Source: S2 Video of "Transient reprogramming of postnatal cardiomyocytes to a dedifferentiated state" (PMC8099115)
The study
The authors culture primary ventricular cardiomyocytes from 2-day-old Sprague-Dawley rats, transduce them with a non-integrating adenovirus encoding Oct3/4, Sox2, Klf4 and c-Myc (OSKM), and test how the cells respond over the following days. An empty adenovirus (Ad-CMV-Null) is the control.

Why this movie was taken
It shows the live culture 3 days after transduction with the OSKM vector, Ad-CMV-MKOS (5 PFU/cell unless otherwise noted). The matching control culture is in a separate movie, S1 Video. Single panel, transmitted light in a phase contrast view, Olympus IX83 inverted microscope, 20x objective. There is no fluorescent marker; the paper does not explain the orange tint on bright cells. The cultures are enriched for cardiomyocytes but may contain some non-myocytes. The black side bars are only framing. No clock or scale bar is printed; frame interval and playback speed are not stated, and many frames are duplicates.

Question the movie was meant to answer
What do the cells look like 3 days after OSKM transduction, and is there any spontaneous contractile activity in the field, and if so, where and how regular?

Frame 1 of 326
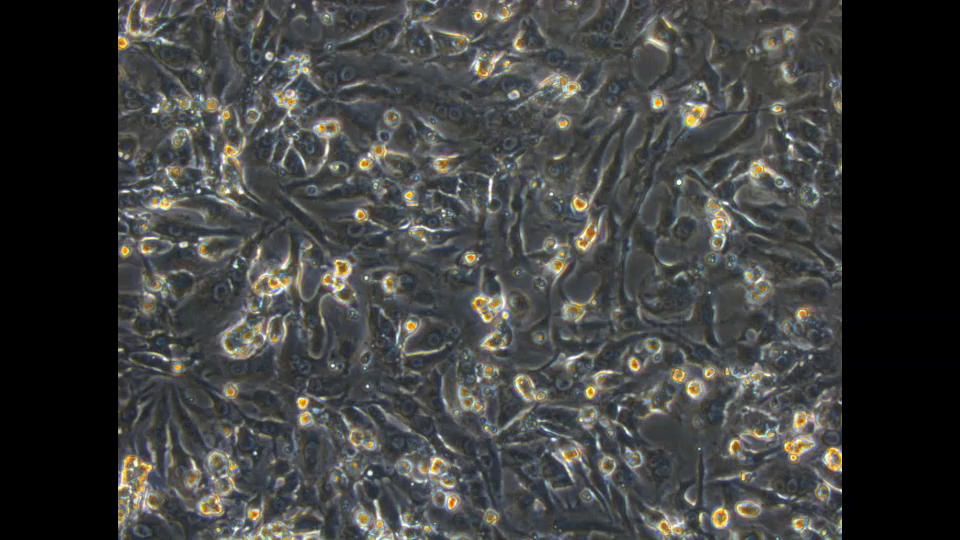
Neonatal rat ventricular cardiomyocytes are being filmed three days after an adenovirus delivered OSKM, which is expressed from DNA that does not normally integrate into the genome. In cultures like this, myocytes attach, spread and couple through gap junctions. Spontaneous depolarisation in some cells opens L-type calcium channels, the sarcoplasmic reticulum releases more calcium, and sarcomeres shorten; coupling lets neighbours beat together. The reprogramming factors could push cells toward proliferation and dedifferentiation, which usually weakens sarcomeres and calcium handling, so contraction is a simple live test of how much myocyte function remains.

The cells now form a nearly continuous, uneven layer. Many are flat, with round nuclei and nucleoli visible, while others are drawn out into spindles and aligned strands, some converging on shared foci as if pulling on common attachments. Smooth-edged gaps remain between them. Numerous rounded, refractile cells sit singly or in clusters on the layer; they may be dying, poorly attached or in mitosis, and phase contrast cannot separate these, nor myocytes from fibroblasts. The orange tint reports no marker. I see no clearly compact, stem-cell-like colony. A single frame cannot show beating, so contractility and its rhythm remain open.

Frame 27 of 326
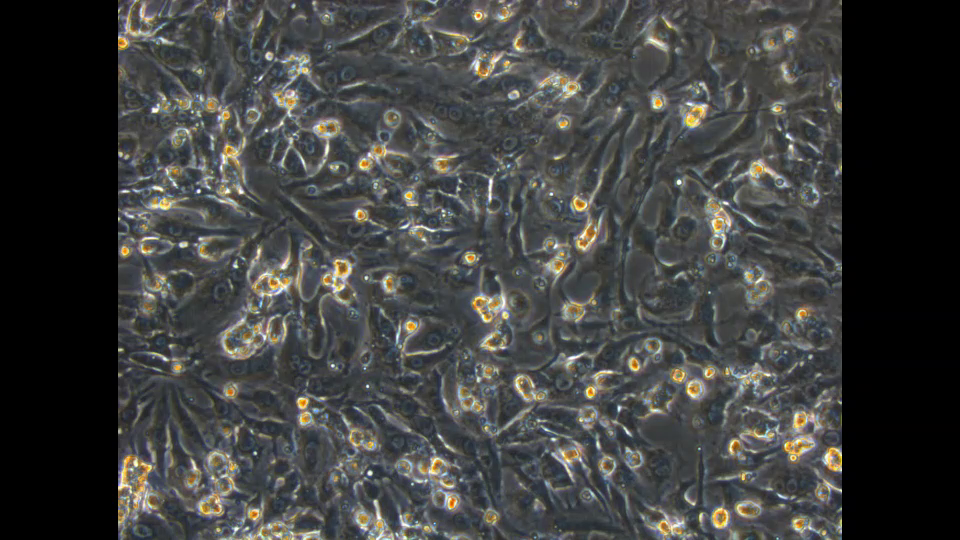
The cells did not visibly shorten or shift over this interval. The strands converging on the radial foci keep their length and angle, the gaps between cells keep their outlines, and the rounded cells stay in place. A coupled myocyte sheet in active systole should briefly pull strands toward a focus and drag attached neighbours, then release them. I see no such inward-and-back movement, even around the large focus where strands meet.

The layer therefore looks mechanically quiet so far. The converging strands may hold steady tension, but their shape alone does not show that they beat. The quiet could reflect loss of excitability, calcium handling or sarcomere function under OSKM, or simply a pause between slow beats. With an unknown frame interval and duplicated frames, a short twitch could also be missed. No rounded cell visibly divides or detaches, so their identity remains open.

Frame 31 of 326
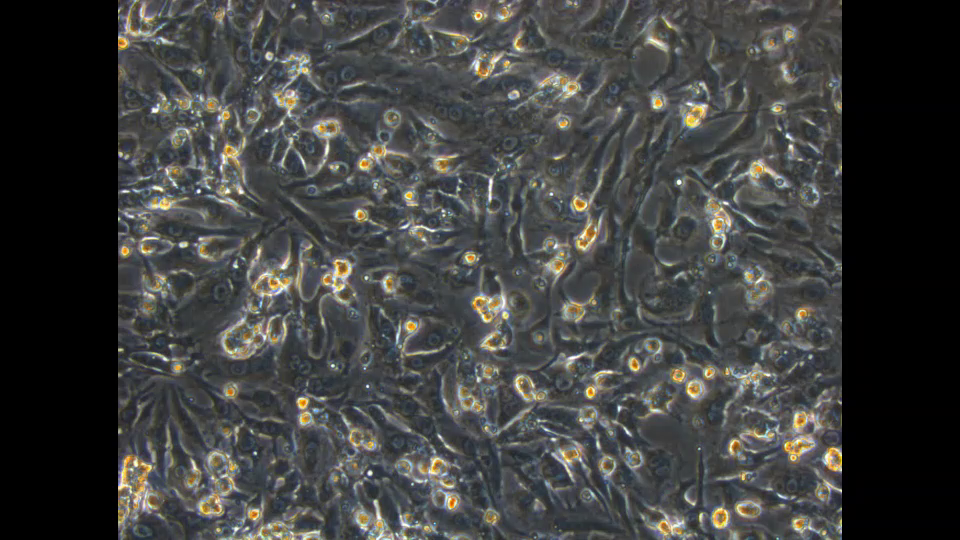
The layer stays mechanically quiet: no cell clearly shortens, and no strand is drawn toward its focus and released. In the centre of the field, the clustered rounded cells, the large flat cell beside them and the V-shaped meeting of strands below all keep their spacing. Slight changes in fine texture come without displacement, so they probably reflect image encoding rather than contraction.

A twitching myocyte would tug on the cells attached to it, so this stillness argues against a strong coupled beat during the interval. It does not rule out weak twitches or a long pause between beats, because only a few frames have passed and some are duplicates. The rounded cells hold their positions, so at least those in the centre are probably still attached to the layer or dish rather than floating free, although this does not show whether they are alive.

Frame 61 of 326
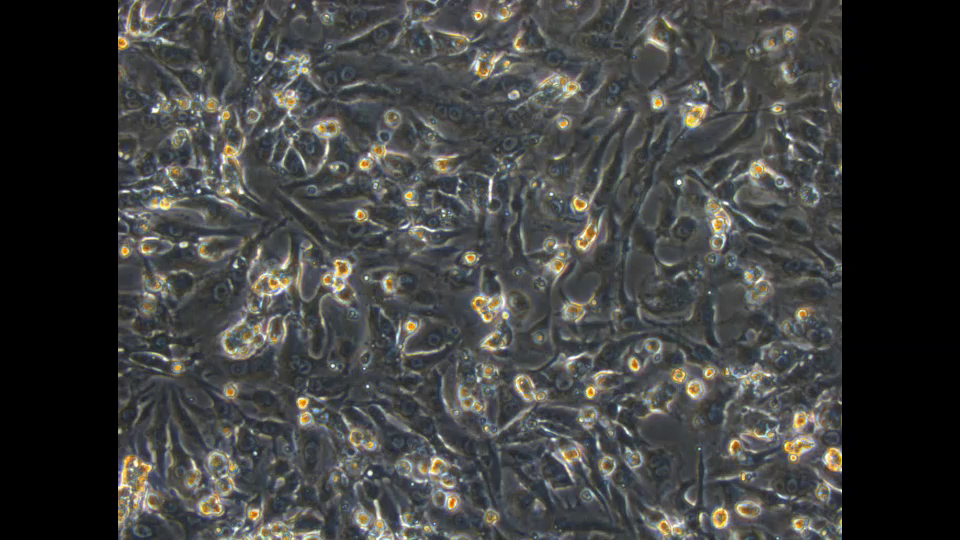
The layer remains mechanically quiet, now over a longer stretch. Around the large radial focus, where a contraction should be easiest to see, the converging strands keep their length and angle, and the rounded cells beside them keep their spacing. None is drawn inward and released, so I see no sign of a wave of excitation passing through coupled myocytes and shortening them together.

Neonatal rat myocytes in healthy culture commonly beat about once a second or faster. If playback is near real time, this interval would cover only about one such cycle, so the stillness weakens the case for fast, regular beating without excluding slow or sporadic beats. The strands' steady shape fits sustained tension from actomyosin and adhesions, which needs no calcium-triggered twitch and could come from fibroblasts as well as myocytes. Whether OSKM has silenced pacemaking, calcium release or the sarcomeres themselves cannot be told from stillness alone.

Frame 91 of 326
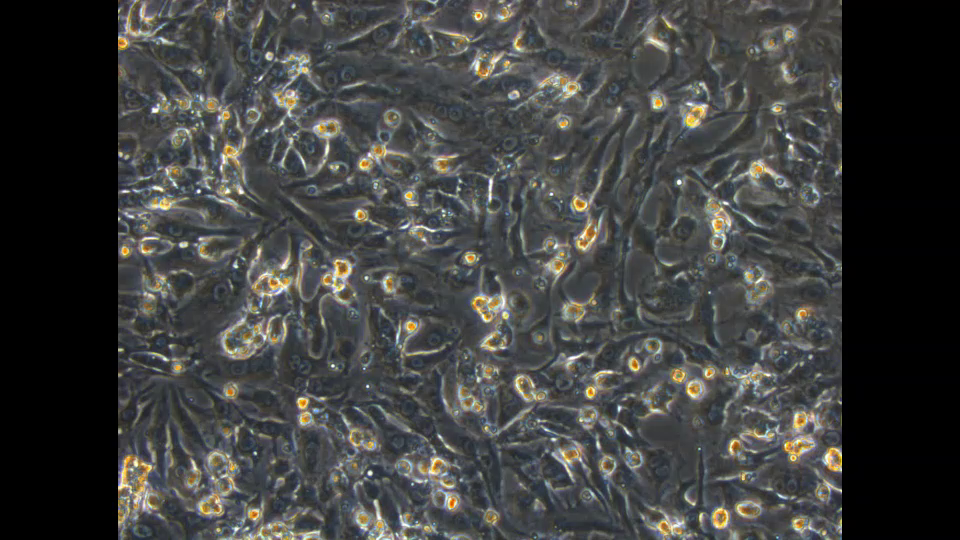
The layer stays mechanically quiet. At the large radial focus the strands neither shorten nor swing, and the rounded cells and the thin forked processes beside it keep their spacing, so no myocyte there is pulling on its neighbours with a visible twitch. The second radial focus, lower in the layer, holds its shape too, and the smooth-edged gaps neither narrow nor reopen.

If playback is near real time at about 30 frames per second, the quiet now spans about three seconds, long enough for several beats at the rate common in healthy neonatal rat cultures. That makes fast, regular, coupled beating unlikely in this field, although slow, sporadic or very weak beats remain possible. The stillness fits myocytes that are not firing, or that fire without effective calcium release or sarcomere shortening. Only the matching control can show whether OSKM, rather than culture or imaging conditions, is responsible.

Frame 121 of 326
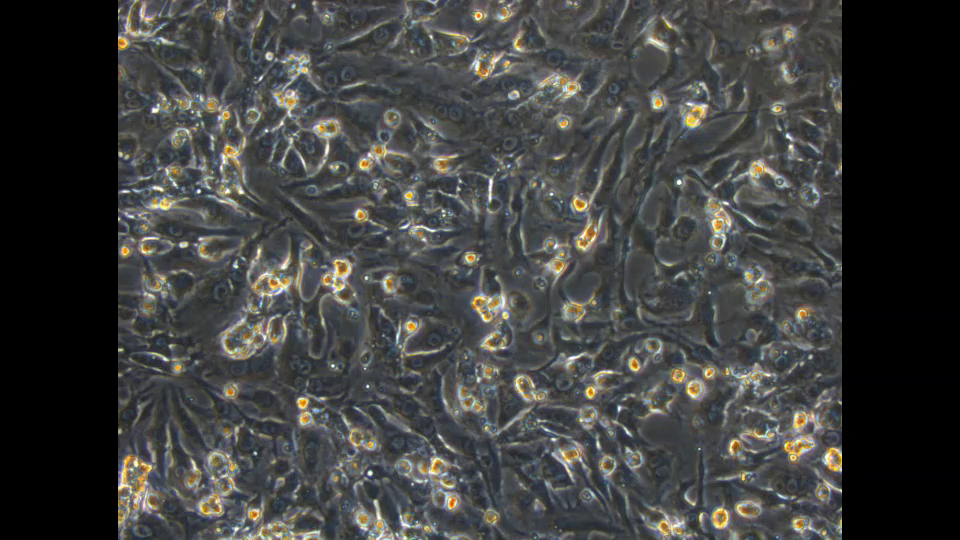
The layer still shows no beat. Between the two radial foci, the long looped cell margin, the granular cluster of rounded cells and the forked process carrying a single rounded cell all keep their shapes and spacing. Rounded cells resting on the layer act as passive markers, because a myocyte shortening beneath one should rock it and then let it return. None does, so the quiet extends to the flat cells as well as the strands.

If playback is near real time, about four seconds have now passed without a twitch, which further weakens the case for regular beating, though not for rare or very weak beats. The rounded cells also neither bleb, divide nor detach, but those processes usually take minutes to hours, so their stillness says little about whether they are dying or in mitosis. The missing step, whether firing, calcium release or sarcomere shortening, remains unresolved without a calcium or voltage signal.

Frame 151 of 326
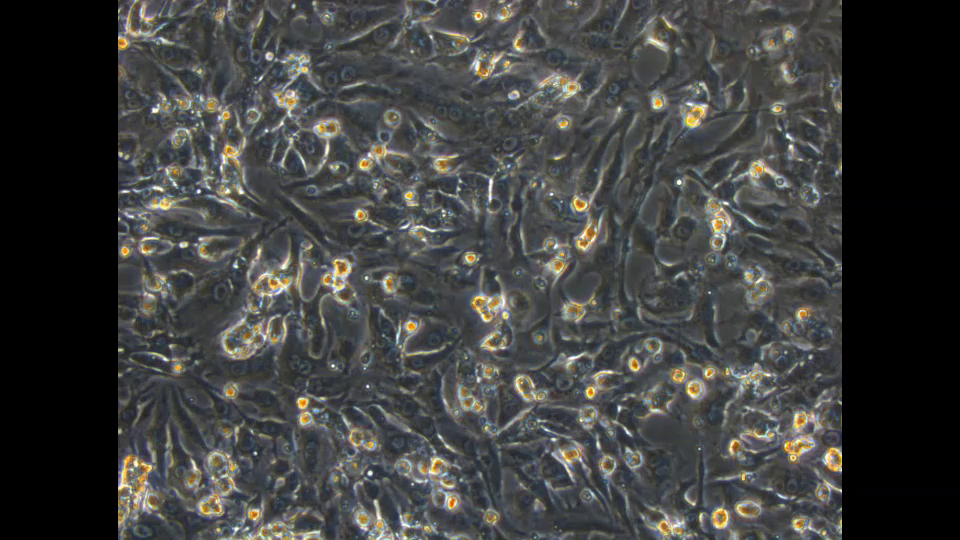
The layer again shows no beat. The flat cells between the granular cluster and the forked process keep their margins, the paired rounded cells below them stay the same distance apart, and the strands of both radial foci neither shorten nor recoil. No convincing local twitch appears either, so I see no sign of a single uncoupled myocyte beating alone. The quiet is therefore not simply lost synchrony among myocytes that all fire for themselves, because those would beat out of step. In neonatal rat cultures, though, only some myocytes usually fire spontaneously and the rest follow through gap junctions, so a scarcity of pacemaking cells could silence the layer even if the followers' calcium release and sarcomeres still work.

At near real-time playback the quiet would now span about five seconds, though the true duration is unknown. Rare beats, or shortening too small to displace a cell edge, remain possible, and stillness alone does not show that the myocytes have dedifferentiated.

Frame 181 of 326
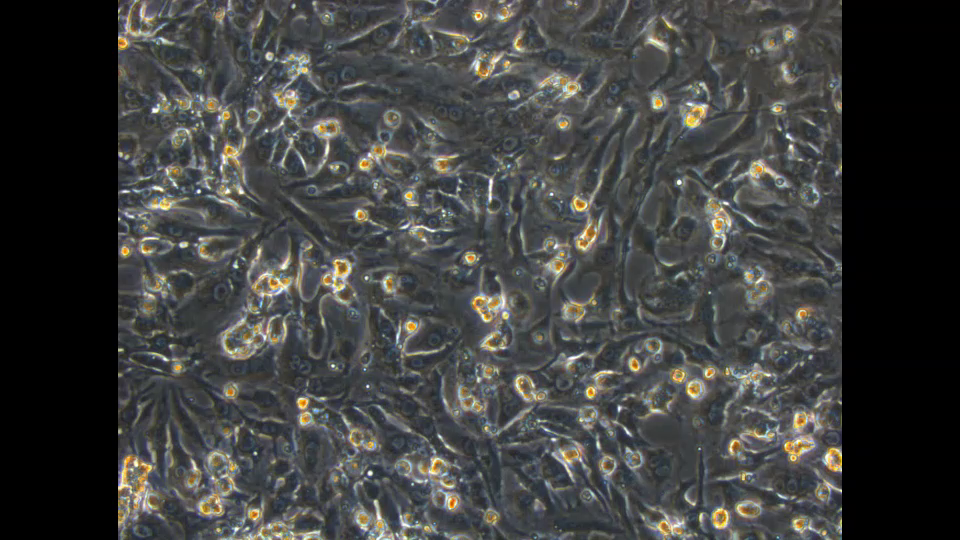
The layer still shows no beat. The strands of both radial foci, the looped cell margin between them and the forked process with its rounded cell keep their shapes and spacing, with no inward pull or recoil. A small cluster of bright rounded cells just below the large focus trembles very slightly back and forth, in no settled direction, while the flat cells and strands beside it stay still. That fits rounded cells held loosely to the layer and jostled by the medium better than a myocyte twitch, which should pull one way, recoil and drag its neighbours.

Reduced pacemaking, with or without weaker coupling, remains as plausible as failed calcium release or sarcomere shortening. Pacing the culture electrically would help separate these: a twitch on stimulation would show that the contractile machinery still works.

At near real-time playback the quiet would now span about six seconds, so only rare or very weak beats remain likely to have been missed.

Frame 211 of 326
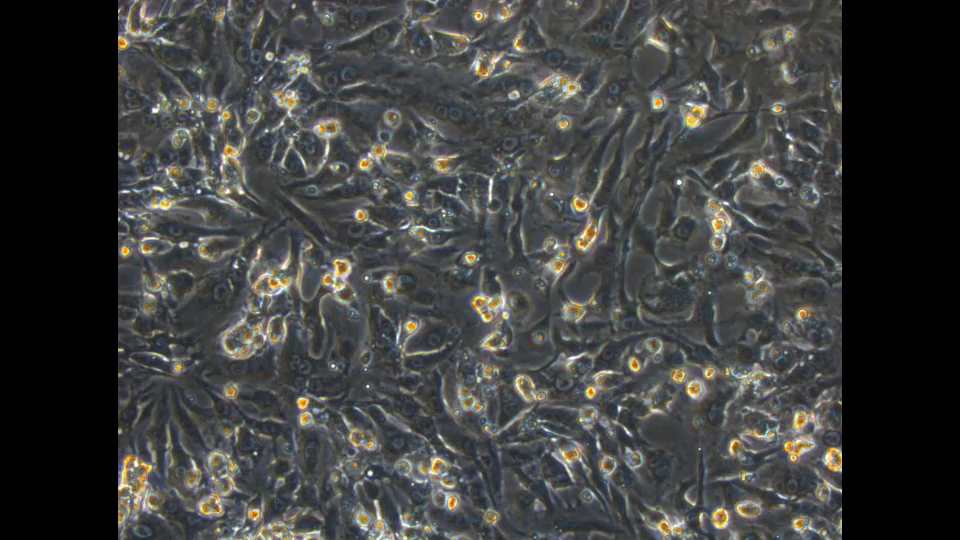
The layer still shows no beat. The forked process and its rounded cell, the looped margins beside the granular cluster and the oblique strands below them hold their shapes and spacing, with neither a quick pull and recoil nor a slow net shortening.

Myocytes can also stop beating because calcium overload locks their sarcomeres in contracture, which would shorten or round them up. The flat and elongated cells stay spread, so visible contracture does not explain their stillness; any myocytes among them are more likely at rest or unable to generate much force. Some of the refractile rounded cells could be hypercontracted myocytes, but phase contrast cannot separate these from dying, mitotic or poorly attached cells.

At near real-time playback the quiet would now span about seven seconds, which further weakens the case for regular beating without showing how OSKM might have stopped it.

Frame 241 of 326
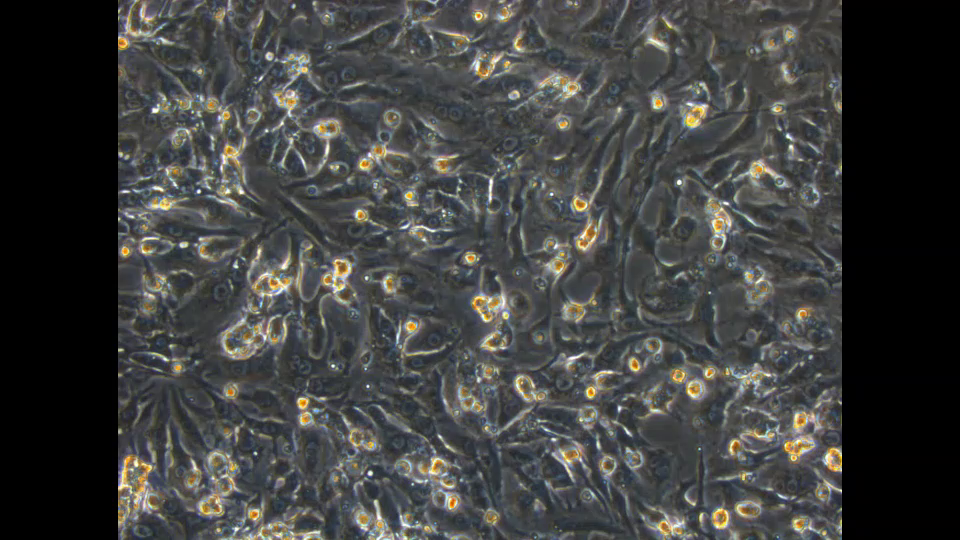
The layer still shows no beat. Around the large radial focus, the dark strands, the forked processes above them and the rounded clusters below keep their lengths and spacing throughout, so no attached myocyte is visibly pulling and releasing its neighbours.

A neonatal rat myocyte twitch usually takes a few tenths of a second to shorten and relax. If playback is near real time, such a twitch would span several frames, so a strong one would be hard to miss, and the quiet would now span about eight seconds. Very weak shortening, or beats more widely spaced than this, remain possible.

OSKM is one candidate cause, perhaps by lowering expression of ion-channel, calcium-handling or sarcomere genes. Stress from the adenovirus itself is another, and the empty-vector control is the comparison that would help separate them. This movie alone cannot.

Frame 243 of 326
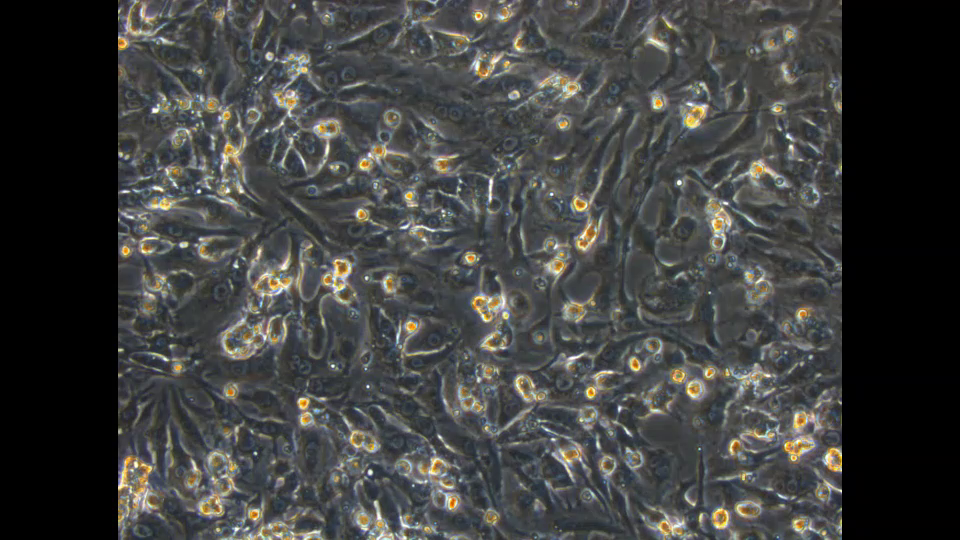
Myocytes across the field begin to contract together, the first beat of the recording. A pair of rounded cells beyond the lower focus moves most, and the strands and flat cells around it are dragged along. At the same moment the bright rounded cell on the strand flanking the large focus is pulled along that strand, the rounded cell on the focus's central-field side slides away from the focus, and rounded cells on the far side of the field shift as well. Directions differ from place to place and some neighbours converge, as when separate cells shorten; stage drift would carry everything the same way. The centres of both foci stay still.

At near real-time playback, more than half of the movement develops within about 0.1 seconds, which suits a calcium-triggered twitch. Some myocytes here therefore still fire, release calcium and shorten their sarcomeres. The near-simultaneous start over the whole field suggests that one impulse reaches them through gap junctions, because independently firing cells would rarely coincide. The impulse probably crosses faster than the recording can resolve, so its origin, inside or outside the field, is not visible.

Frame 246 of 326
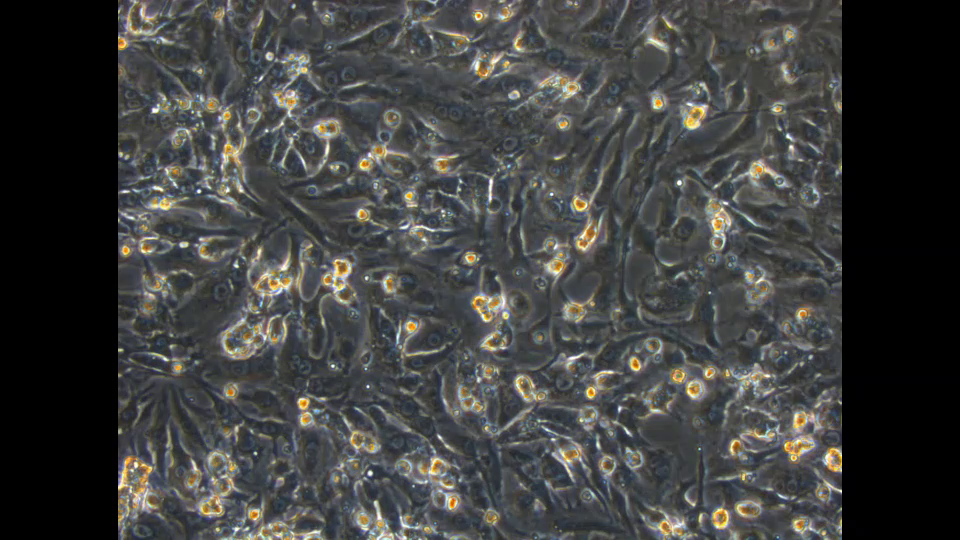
The contraction reaches its peak in most places. Movement can now be detected over roughly a fifth of the field: the rounded pair beyond the lower focus has been carried farthest, the bright rounded cell and strand beside the large focus are pulled along their length, and cells on the far side that were only starting to move have caught up. Several neighbours are drawn toward each other, including the rounded cell on the large focus's central-field side and the cells beyond it, so myocytes between them are probably shortening.

Most sites go from rest to peak in about 0.1 to 0.2 seconds at near real-time playback, a normal pace for a neonatal twitch. Rounded cells on the layer probably ride on contracting cells beneath them, since they move in whichever direction the local layer does. The large focus itself and the granular cluster barely move, as points held by firm adhesions or balanced pulls would. A few sites lag, so not every cell shortens at the same speed.

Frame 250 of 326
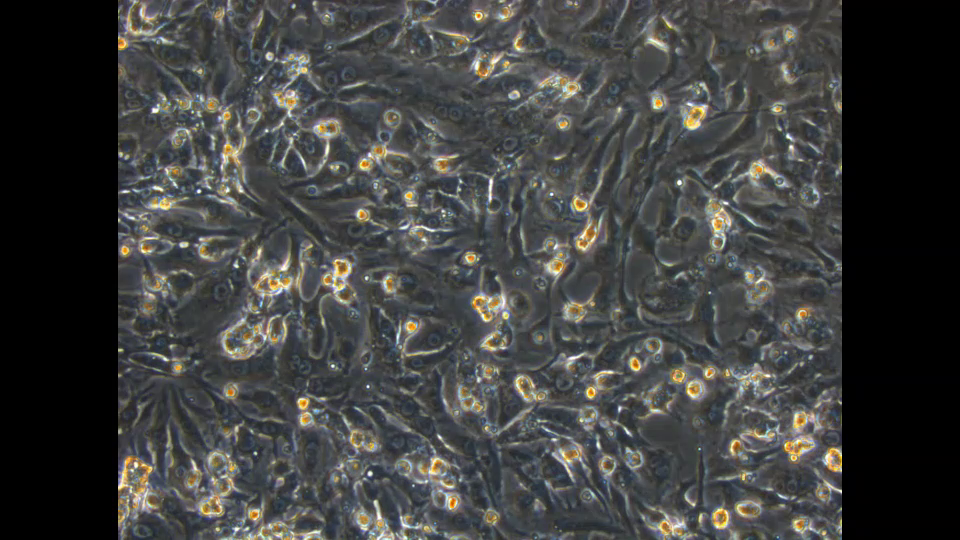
The myocytes hold near-peak contraction, and the first cells begin to relax. The rounded pair beyond the lower focus has already recoiled by about a third, while the rounded cells flanking the large focus and those on the far side remain close to their greatest displacement. A few lagging places are still being pulled further. In the centre of the field, the clustered rounded cells and the large flat cell beside them barely shift, so that patch contracts little or is shielded from the pull around it.

Calcium bound to troponin keeps cross-bridges cycling at this stage, until the sarcoplasmic reticulum and membrane exchangers lower calcium again. That cells start together but relax at different times suggests a shared trigger followed by calcium removal, or mechanical loading, that varies from cell to cell. The quiet central patch could hold non-myocytes or myocytes that no longer shorten; without a marker these cannot be separated.

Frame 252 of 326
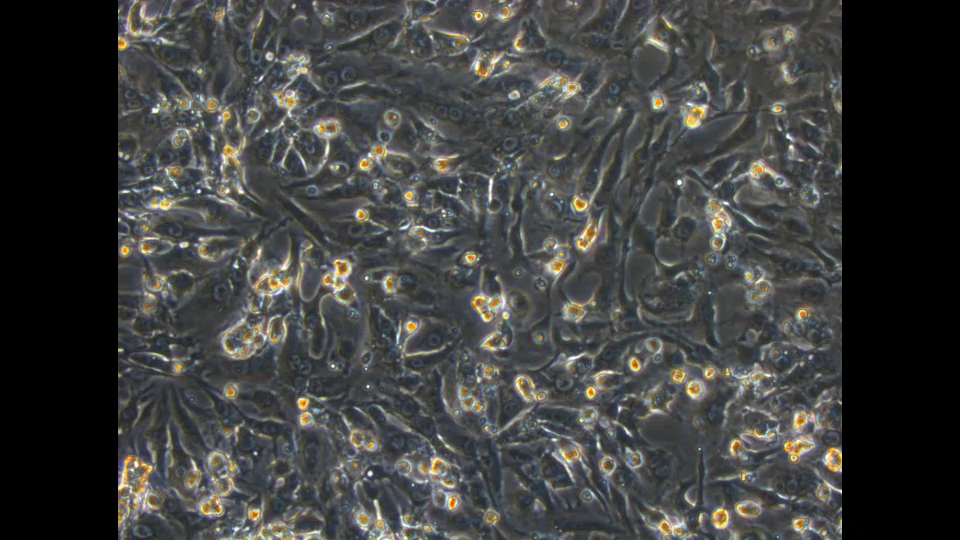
The contracted myocytes are relaxing. On average about half of the displacement has been lost, and the rounded cell on the large focus's central-field side and the bright rounded cell on the opposite strand both move back toward the focus. This inward movement is the recoil, not the pull: contraction had drawn both cells away from the focus, so the strongest shortening lay farther out along the strands rather than at the focus itself. The second focus keeps its centre still.

A few sites, near the edges of the field, are only now at their greatest displacement, roughly 0.1 to 0.2 seconds behind the rest at near real-time playback. They may shorten more slowly, or be stretched by neighbours. As calcium falls, cross-bridges detach and elastic elements in the cells and their attachments return the layer toward its resting shape. Myocytes here therefore still complete a twitch, including relaxation; one event says nothing about rhythm.

